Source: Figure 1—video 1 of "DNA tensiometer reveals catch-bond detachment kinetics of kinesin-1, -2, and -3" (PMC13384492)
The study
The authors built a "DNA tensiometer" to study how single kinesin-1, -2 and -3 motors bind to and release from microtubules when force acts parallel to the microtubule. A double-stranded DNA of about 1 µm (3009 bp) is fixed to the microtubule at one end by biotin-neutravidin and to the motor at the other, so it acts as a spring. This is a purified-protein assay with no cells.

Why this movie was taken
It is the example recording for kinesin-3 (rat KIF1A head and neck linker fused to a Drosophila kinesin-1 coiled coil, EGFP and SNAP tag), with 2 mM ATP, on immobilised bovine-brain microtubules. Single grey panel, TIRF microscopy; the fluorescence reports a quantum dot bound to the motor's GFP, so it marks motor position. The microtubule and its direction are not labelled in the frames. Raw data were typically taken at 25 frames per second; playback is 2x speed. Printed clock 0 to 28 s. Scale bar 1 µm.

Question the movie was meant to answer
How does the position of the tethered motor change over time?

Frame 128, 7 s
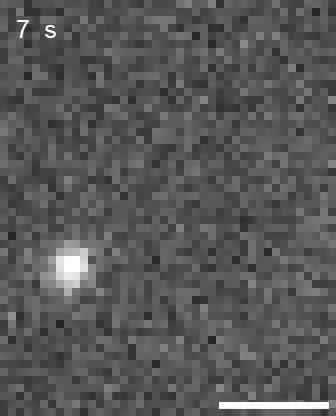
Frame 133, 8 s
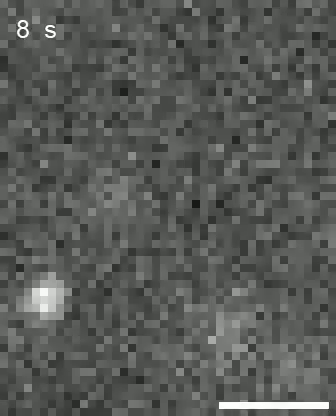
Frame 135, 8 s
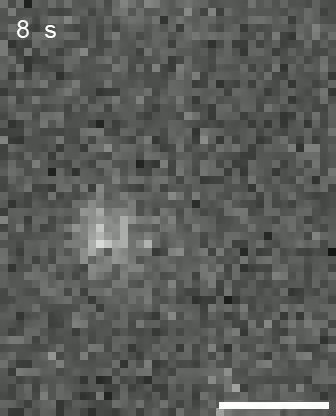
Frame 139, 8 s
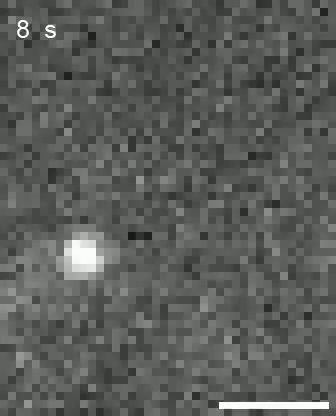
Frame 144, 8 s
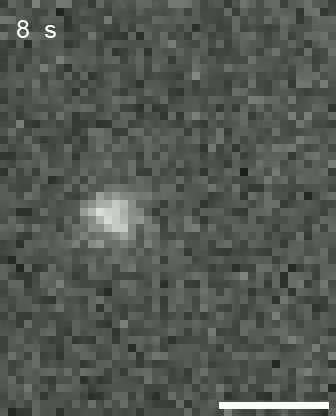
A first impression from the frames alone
Several early stops and releases may cluster at the same place on the microtubule. Seen: the 6 s run ended about 0.35 µm short of the first stall. The 15-17 s run stopped for 1.7 s about 0.25-0.3 µm short. In the 26 s reading, the faint spot left during release lies at nearly the same axial position as the 15-17 s hold. The last run probably ended in the same region. Established: DNA at this extension pulls with only about 0.1-0.2 pN, too little to stall the motor. Inference: a lattice defect, an extra neutravidin on a biotin-tubulin, or another obstacle may pause or eject the motor with some probability. Runs at 2, 8, 9 and 21 s passed this region, so it could only be a partial or protofilament-dependent barrier. The notes treat these endings as separate chance events.

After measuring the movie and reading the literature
Motor often stops at one microtubule spot
On 5 of 12 passes a single tethered kinesin-3 let go within 50 nm of one spot on its track, once after standing still there for 1.7 s, but this is not clearly more than other motors in the study do, and whether an obstacle sits there is untested.

A single kinesin-3 tied to its microtubule by 1 µm of DNA walks out, stalls near 0.85-0.91 µm, lets go and tries again. The first reader suspected that several early failures happened at one place. The pattern is there; its cause cannot be tested with this movie.

I tracked the spot in the file's 200 distinct images. Of 12 ramps that reached the stretch, 5 ended within 40 nm of 594 nm and 7 went on. One of the five is a hold: the motor stood still for 1.7 s with 6.5 nm jitter, then detached. The others ended at 571, 598, 615 and 621 nm after correction for motion during the exposure, a step that itself shifts ends by up to 72 nm.

Is that more than chance? Under a constant release rate, p=0.002-0.011; a rate rising with extension gives 0.003-0.032. Three results pull the other way. Leaving out the hold gives p=0.03-0.18. A broad rise in release around 600 nm gives 0.03-0.12. And in five other kinesin-3 tensiometers read by eye, early ends at these distances are also common: p=0.04-0.09 by scan and 0.08-0.61 around the hold. Those tensiometers presumably sit on other lattice, so part of the cluster looks like normal behaviour of the assay.

What could sit there? The tether pulls with only about 0.16 pN by the worm-like chain, so a full stop needs another cause. Rigor kinesin and neutravidin are in the assay, and kinesin-1 is known to stop at obstacles on biotinylated microtubules. But runs crossing the spot did not slow there, stopping runs were not displaced sideways, neutravidin barely changed kinesin-1 run durations, and kinesin-1 did not pause preferentially at engineered defects. A brief DNA snag could make the hold a true stall on a shorter tether; the authors invoke DNA structure for short tensiometers. A Qdot artefact during the hold is not excluded, since the Qdot-free control used kinesin-1.

The paper appears to plot this recording and mentions pauses. Its ramp model assumes a constant release rate, and I found no discussion of repeated ends at one spot.

Seen: five early ends, one with a hold, in a 50 nm band, in one molecule. Untested: any site, and any effect on the paper's detachment rates. I favour ordinary ramp detachment plus one unexplained hold (about 50%) over a partial obstacle (about 35%).

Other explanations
1. Partial obstacle at one lattice site, about 35%. For: 5 of 12 crossings end there, one with a complete 1.7 s stop where the tether pulls about 0.16 pN (worm-like chain, calculated; the paper itself estimates about 1 pN from ramp slowing); same motor reaches 850-910 nm before and after; neutravidin on biotin-tubulin and full-length rigor kinesin are in the assay; holds in other traces lie at different distances. Against: 7 of 12 crossings pass; crossing runs do not slow systematically at 600 nm, the one slow stretch being at 435-476 nm; sideways position of stopping and crossing runs is the same (p=1.0, 6 versus 6, little power), so protofilament dependence is unsupported; the paper found kinesin-1 run durations little changed on neutravidin microtubules (0.92 vs 1.04 s); p=0.08-0.61 anchored against other tensiometers.
2. Temporarily shortened or snagged tether, so the hold is a true stall: about 10% for the whole pattern, more for the hold alone. For: authors invoke DNA secondary structure or mispriming for tensiometers stalling repeatedly at 500 or 800 nm; hold jitter (6.5 nm) equals that of the first stall (6.9). Against: 860 nm was reached just before; it must shorten within one slip; four ends had no hold.
3. Drift or localisation error, under 5%: stall position varied by about 60 nm axially and 50 nm sideways, which blurs rather than makes a cluster, but also limits any claim of a single site to tens of nm.
4. Qdot sticking or a second motor during the hold: the Qdot-free control was done for kinesin-1 only; not excluded for this kinesin-3 hold.

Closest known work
Nearest outside paper: PMC6783262 (passages read): single kinesin-1 pauses, mostly permanently, at Qdot obstacles on biotinylated microtubules. Same: stop at an obstacle. Differs: kinesin-1, known added obstacles, no tether bringing one motor back.
PMC13384492 (source, passages read): appears to plot the same trace; I found no test of where ramps end.
PMC5347089 (passages read): kinesin-1 release at control sites 23±6%, an annealed-site effect on release, but no preferential pausing there, which argues mildly against a defect as cause of the hold.
PMC6139881 (passages read): model; cites Telley et al. that motors detach faster on meeting rigor mutants; spontaneous pauses of about 0.12 s, far shorter than 1.7 s.
PMC13016605 and PMC7844421: search results only, not opened.
Left as new: only the suggestion that one tethered kinesin-3 revisits and fails at one spot; unproven.

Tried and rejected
Sideways offset of stopped versus crossing runs: no difference. Slowing at 600 nm in crossing runs: not seen. Cluster without the hold: marginal, p=0.03-0.18 depending on window and null. Excess over other tensiometers: weak, p=0.04-0.61. Hazard simply rising with extension: does not remove the excess. Sequence-fixed DNA feature: disfavoured by differing hold distances. Drift or localisation error as source: rejected. Windows were chosen after seeing the data; several are given. My first submission said four other kinesin-3 tensiometers and six crossings; correct are five and seven.

